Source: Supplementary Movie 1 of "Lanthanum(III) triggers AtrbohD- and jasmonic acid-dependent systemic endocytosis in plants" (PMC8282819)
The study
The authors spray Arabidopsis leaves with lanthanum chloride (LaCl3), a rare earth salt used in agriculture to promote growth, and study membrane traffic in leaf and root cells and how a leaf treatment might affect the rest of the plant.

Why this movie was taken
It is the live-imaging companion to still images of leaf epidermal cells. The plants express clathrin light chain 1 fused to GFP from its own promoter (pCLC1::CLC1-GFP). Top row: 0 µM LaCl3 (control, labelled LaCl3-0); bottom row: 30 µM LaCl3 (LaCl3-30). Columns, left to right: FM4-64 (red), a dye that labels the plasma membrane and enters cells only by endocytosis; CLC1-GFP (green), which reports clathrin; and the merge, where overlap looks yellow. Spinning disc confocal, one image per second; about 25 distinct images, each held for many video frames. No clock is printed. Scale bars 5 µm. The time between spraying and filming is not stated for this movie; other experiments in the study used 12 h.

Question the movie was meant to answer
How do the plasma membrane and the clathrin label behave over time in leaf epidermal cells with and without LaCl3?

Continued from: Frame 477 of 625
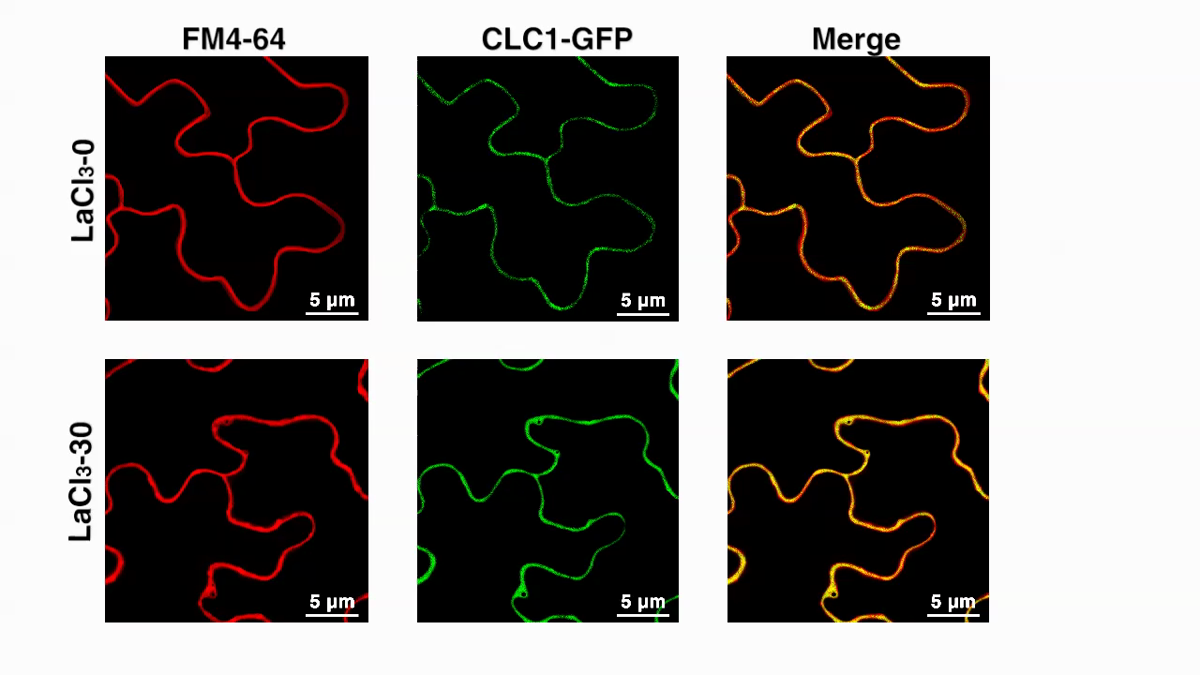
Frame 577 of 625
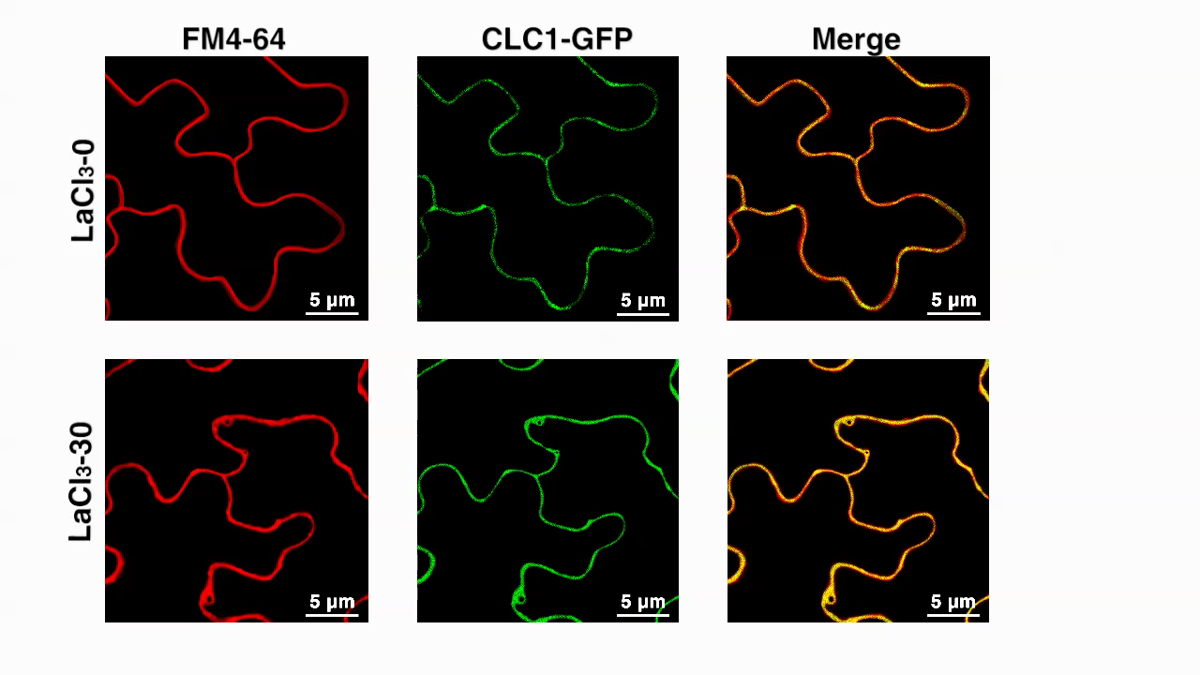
The treated cells keep the lower-lobe, upper-lobe and neck rings for about four more seconds, strengthening the case for held rather than passing structures. The lower-lobe ring nevertheless creeps about half a micrometre along its wall, and its dark centre ends at its widest so far, roughly half a micrometre, while the upper-lobe ring gains what looks like a small adjoining compartment. Both could be pliable membrane folds or cortical compartments moving and rotating through the optical plane. None detaches, so uptake remains unshown. The bump on the long lobe's flank also persists.

By contrast, the wall beside the three-way junction, flat again for about two seconds, thickens once more and is still partly thick at the end. Repeated swelling at one spot fits pulses of cytoplasm or an organelle that lingers there.

CLC1-GFP returns at the long lobe's tip, then weakens again, and the right-hand treated wall finishes thin while FM4-64 largely holds. Beneath such local reversals, the treated cells do not regain their earlier clathrin level: the walls sit about a quarter below their early peak, against about 5% for FM4-64, while the control is nearly unchanged. Gradual bleaching, focus drift or a real loss from the cortex could each contribute. The control remains sparse, grainy and ring-free.

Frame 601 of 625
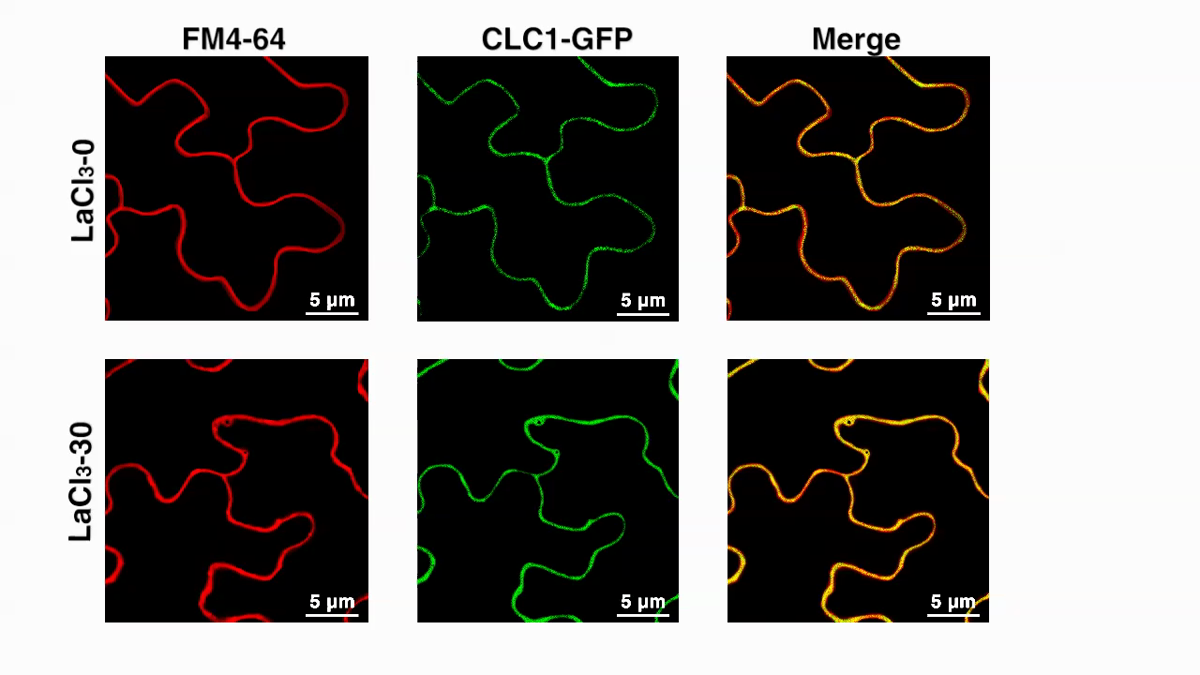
The treated cells lose their longest-lived ring within about one second. On the lower lobe, the dark-centred structure, at its widest a second ago, is gone, leaving only a slightly thickened wall in both FM4-64 and CLC1-GFP. The upper-lobe and neck rings and the bump on the long lobe's flank remain, so a field-wide focus shift is unlikely. A membrane fold may have flattened back into the plasma membrane, or a cortical compartment may have moved along or out of the optical plane. Release into the cell is also possible, but no free ring appears nearby, so this disappearance does not demonstrate uptake. The structure was held for about 20 seconds, but not permanently.

CLC1-GFP becomes more even, but not stronger, along the right-hand treated wall, and thins just beside the three-way junction, where FM4-64 is better retained. The control stays ring-free, but its clathrin line rises by about 14% to its highest level and fills in, with FM4-64 unchanged. The treated excess therefore shrinks to about 1.2-fold, though the treated line is still wider and less broken. So large a one-second change in the control shows how much these levels owe to cytoplasm, focus or detection rather than to coats alone.

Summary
Pavement cells keep a thin layer of cytoplasm against their plasma membranes, where, in plants generally, clathrin coats shape membrane into endocytic vesicles. Over about 24 seconds, both leaves hold their cell outlines and FM4-64 label. From the first image, CLC1-GFP is sparse and grainy along control membranes but stronger, about 1.7-fold, and nearly continuous in LaCl3-treated cells. Individual walls dim and recover locally, probably through shifting cytoplasm, membrane tilt or focus. From about 19 seconds the treated label also stays lower, finishing about a quarter below its early peak, so the excess narrows to about 1.4-fold, and to 1.2-fold in the last image, when the control brightens.

The treated cells also develop wall-attached structures carrying both markers, all bulging into the same pavement cell. A lower-lobe bulge appears by about 4–5 seconds, has two small compartments by 6, simplifies by 16, is widest at 23 and is gone at 24. The upper-lobe ring opens at about 11–12 seconds and the neck ring at about 12–14; both remain at the end. A flank bump begins near 15 and also remains. These could be membrane folds, cortical compartments or cytoplasm around an unlabelled organelle. None visibly detaches, and the control forms no comparable rings.

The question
The movie answers partly. FM4-64-labelled membranes stay largely stable in both leaves, apart from the local bulges and rings in treated cells. CLC1-GFP fluctuates over seconds, and the treated cells keep the wider, more continuous label overlapping FM4-64, but by a shrinking margin (frames 1, 227, 401, 477 and 601). The wall-attached structures are clear in frames 227, 401 and 477, and one is lost at 601.

LaCl3 is therefore associated with more clathrin label at or near the membrane. Because the difference exists at the start, its onset is not seen. The movie's legend describes vesicles pinching off after LaCl3, but the rings are up to about a micrometre across, whereas measured Arabidopsis clathrin-coated structures are about 40–110 nm (PMC7012609), and no release is visible. Single coats and dye uptake cannot be followed, so faster endocytosis is not shown, and there is one field per condition.

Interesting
First, rings with dark centres persist at treated walls, and one disappears at 24 seconds. All face one cell, so they may reflect that cell's state as much as the treatment. FM4-64 is often weaker than CLC1-GFP on their inward rims after 17 seconds. I am confident they exist, but unsure of their identity or any LaCl3 link. Fast z-stacks with endosome, trans-Golgi and vacuole-membrane markers, electron microscopy and blind counts across many cells and leaves would test this.

Second, CLC1-GFP falls and recovers on individual treated walls while FM4-64 largely holds, above a net decline. Moving cytoplasm carrying clathrin is likelier than coat turnover for the fast changes, with moderate confidence; bleaching, focus and real loss are not separated for the slow one. A free cytosolic fluorescent protein, actin disruption and simultaneous two-channel imaging would separate cytoplasm from focus effects.

Third, treated clathrin label is nearly continuous rather than patchy. It could reflect more coats, longer-lived coats or a larger cytoplasmic pool; I am confident of the pattern but not its cause. Surface-view single-particle imaging with an AP-2 or TPLATE marker, plus CLC1-GFP protein measurements, would distinguish these.

